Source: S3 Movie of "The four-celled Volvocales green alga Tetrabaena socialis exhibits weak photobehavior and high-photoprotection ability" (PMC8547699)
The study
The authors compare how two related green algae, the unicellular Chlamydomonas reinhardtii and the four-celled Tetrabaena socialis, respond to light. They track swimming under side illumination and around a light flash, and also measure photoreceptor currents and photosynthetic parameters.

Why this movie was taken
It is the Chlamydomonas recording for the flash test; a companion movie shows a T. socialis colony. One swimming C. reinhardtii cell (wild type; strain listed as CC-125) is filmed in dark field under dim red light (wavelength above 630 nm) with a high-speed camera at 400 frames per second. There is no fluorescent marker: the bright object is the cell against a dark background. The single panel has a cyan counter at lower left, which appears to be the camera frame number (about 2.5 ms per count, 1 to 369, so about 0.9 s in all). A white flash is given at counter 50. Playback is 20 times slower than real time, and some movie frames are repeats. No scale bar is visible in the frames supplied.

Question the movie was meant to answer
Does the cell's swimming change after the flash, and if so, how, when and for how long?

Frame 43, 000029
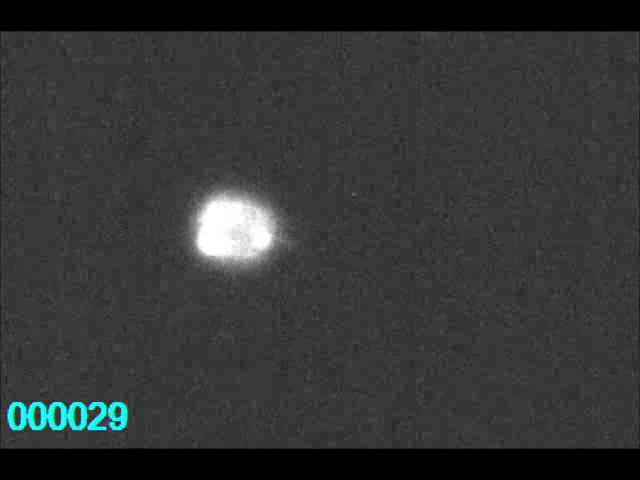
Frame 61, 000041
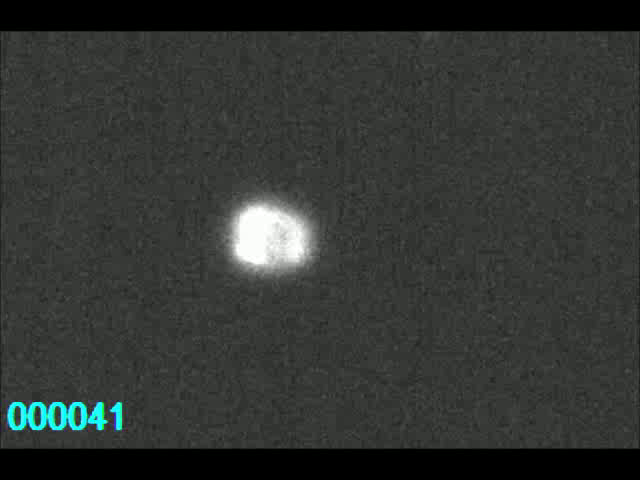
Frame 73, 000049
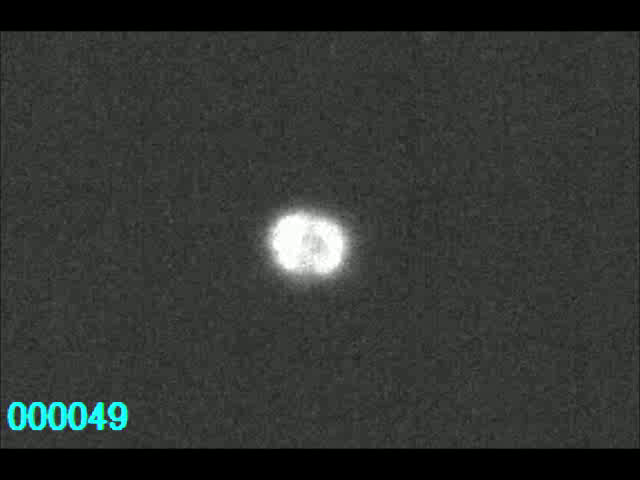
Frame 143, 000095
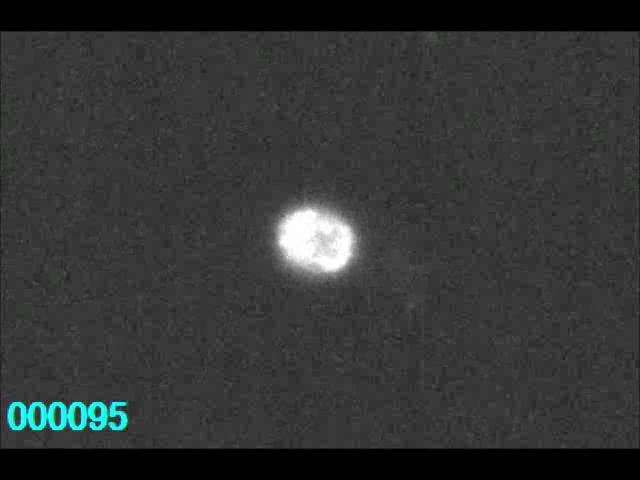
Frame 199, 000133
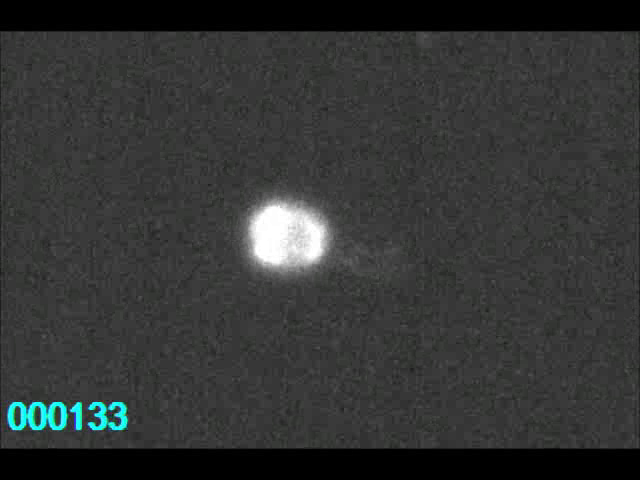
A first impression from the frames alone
Body roll may reverse direction during photoshock and reverse again on recovery. Seen: the lobe-and-cleft pattern seems to run forward, backward, then forward again. Before the flash (counts 21 to 49) it goes from an ovoid with a dim front, to a dim zone with a lower front lobe (29-32), a cleft body (41), and two lobes around a central dim spot (49-53). During backing, similar views recur in roughly opposite order: two lobes (116-133), cleft (147), lower front lobe (158), ovoid with dim front (169-179). After recovery the original order seems to return (313-316, 326, 334-337). The visible cilium agrees in part: it goes from one side of the axis to the other early in the baseline (5 to 32), lies near the axis at 158-214, is on the first side at 257-295, and crosses back by 316-337. Inference: the undulating beat may roll the body in the opposite sense, with turnarounds near the two changes in swimming direction. If so, roll speed falls much less than the roughly fivefold drop in translation, giving many more turns per distance when backing. The notes mention rolling but never its sense. Resemblance was judged by eye from a few saturated views, so pitching or a change of focus could imitate it.

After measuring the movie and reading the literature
Alga unscrews while backing away from flash
In the one cell filmed, after a light flash the single-celled alga backed up and also turned about its long axis in the opposite direction, then returned to its first direction of turning when it swam forward again.

What could not be tested comes first: this is one cell and one flash, no other movie shows a comparable cell, there is no eyespot to give handedness, and the cause of the roll is untested.

Chlamydomonas rolls about its long axis as it swims, which lets its eyespot scan for light. A strong flash makes it back up for a moment with undulating cilia. The first reader suggested that the roll also changes sense. In this cell (1 of 1, at both turnarounds) the pixels support that.

The file holds 369 unique images, one per counter value, with a single saturated flash image at count 50. Aligned to the long axis, the body passes through a recognisable series of views: oval, front nub, cleft, then a box with a dim centre. Backing counts 112 to 171 replay baseline counts 48 to 24 in reverse (rho -0.995, median r 0.91), and recovery plays them forward again. Reversed order scores 0.80 against 0.43 for backing versus baseline, while forward order wins for baseline versus recovery.

The cilium is a second marker, outside the saturated body. It moves across the body axis at +1.31 degrees per count before the flash, -0.44 during backing and +1.12 after recovery, meeting the axis in the matched body views. Body length and aspect stay nearly constant, which argues against pitching.

Roll turns around near counts 74 and 250, translation at 62 and 244. From 60 to 105 the views hardly change, so rolling nearly stops before it reverses.

Two results weaken the wider claim. The front lobe's position alone gives inconsistent signs between windows. And roll per distance during backing is 2.0 to 3.0 times the baseline value but only 1.1 to 1.6 times the recovery value. Backing may therefore be active rolling or little more than a retraced screw path; these data do not decide.

The source paper reports backing, waveform change and trajectory angle. Its Figs 1 and 3, S3 Fig and the passages read give no roll sense for photoshock. The nearest work opened derives forward roll from a non-planar beat, with roll alternating within each stroke. What remains new is the sustained reversal during a live flash response. Older film studies were out of reach and may already state it; one paper on backward-only mutants could not be opened.

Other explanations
1. Pitching out of plane imitates the reversed order. For: projected views of a saturated body; front-lobe position alone is inconsistent. Against: the cilium sweeps laterally through the axis with opposite signs and meets it in the same body views; length and aspect nearly constant. About 4%.
2. Focus drift. For: halo and sharpness change. Against: focus cannot carry the cilium across the axis in step with the body views. About 1%.
3. Roll merely stops during backing. For: views nearly constant over 60-105. Against: they then change steadily in reverse over 110-205. About 1%.
4. Roll continues in one sense and mirror-like views are mistaken for reversal. Against: images were not mirrored before matching, the order is continuous at r about 0.9, and the cilium slope changes sign twice. About 1%.
5. On cause: the cell passively retraces a screw-like path. For: roll per distance in backing is close to that in recovery (1.1-1.6 times). Against: 2.0-3.0 times baseline, and the first roll turnaround lags translation by about 12 counts. Left open, about 50%.
6. Repeated or reversed frames. Against: 369 unique images match 369 counter values. Under 1%.

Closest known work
NEAREST OPENED: PMC7617974 (passages): forward rolling of C. reinhardtii comes from a non-planar beat; within each beat the cell turns CW in the power stroke and CCW in the recovery stroke, the model moving forward and backward respectively. Same: roll sense goes with direction of motion. Differs: the within-beat cycle, not the sustained backing gait after a flash. Left as new: a sustained roll reversal through photoshock and back, in one live cell.
PMC12053360 (passages): uni1 cells turn CCW under a coverslip, demembranated models more often CW; one cilium, in-plane turning, no backing.
PMC7005269 (passages): backward swimming with symmetric waveform under pressure; no roll in the returned passages.
PMC11151096 (passages): mbo mutants swim backward; no roll sense in the returned passages.
PMC7616082, PMC9683786 (passages): Pyramimonas shocks and Chlamydomonas gait changes; no roll sense found for backing.
PMC13333194 (passages): rotating beating plane in a liposome; no backing.
PMC11621555 (passages): only reference-list hits.
PMC2113042 (mbo mutants): could not be opened.
Film studies of the 1970s-80s (Hyams & Borisy; Rueffer & Nultsch) were not reachable; from memory they treat backward swimming and may state its roll sense. Untested lead.

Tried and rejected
Front-lobe position as a roll marker: inconsistent signs (+0.89, +0.49, -0.63, -0.61, +0.13, -0.15 by window), so it does not support the reading on its own; saturation is a likely but untested reason. Baseline-to-recovery ridge as a rate measure: slope interval 0 to 0.67. Roll per distance as proof of active drive: dropped, because it depends on whether baseline (2.0-3.0) or recovery (1.1-1.6) is the reference. Absolute roll frequency and handedness: not obtainable. S5 four-fold colony angle: unwrapping fails in side view. S4 as a strict negative control: saturated, and only 86 counts after the flash.

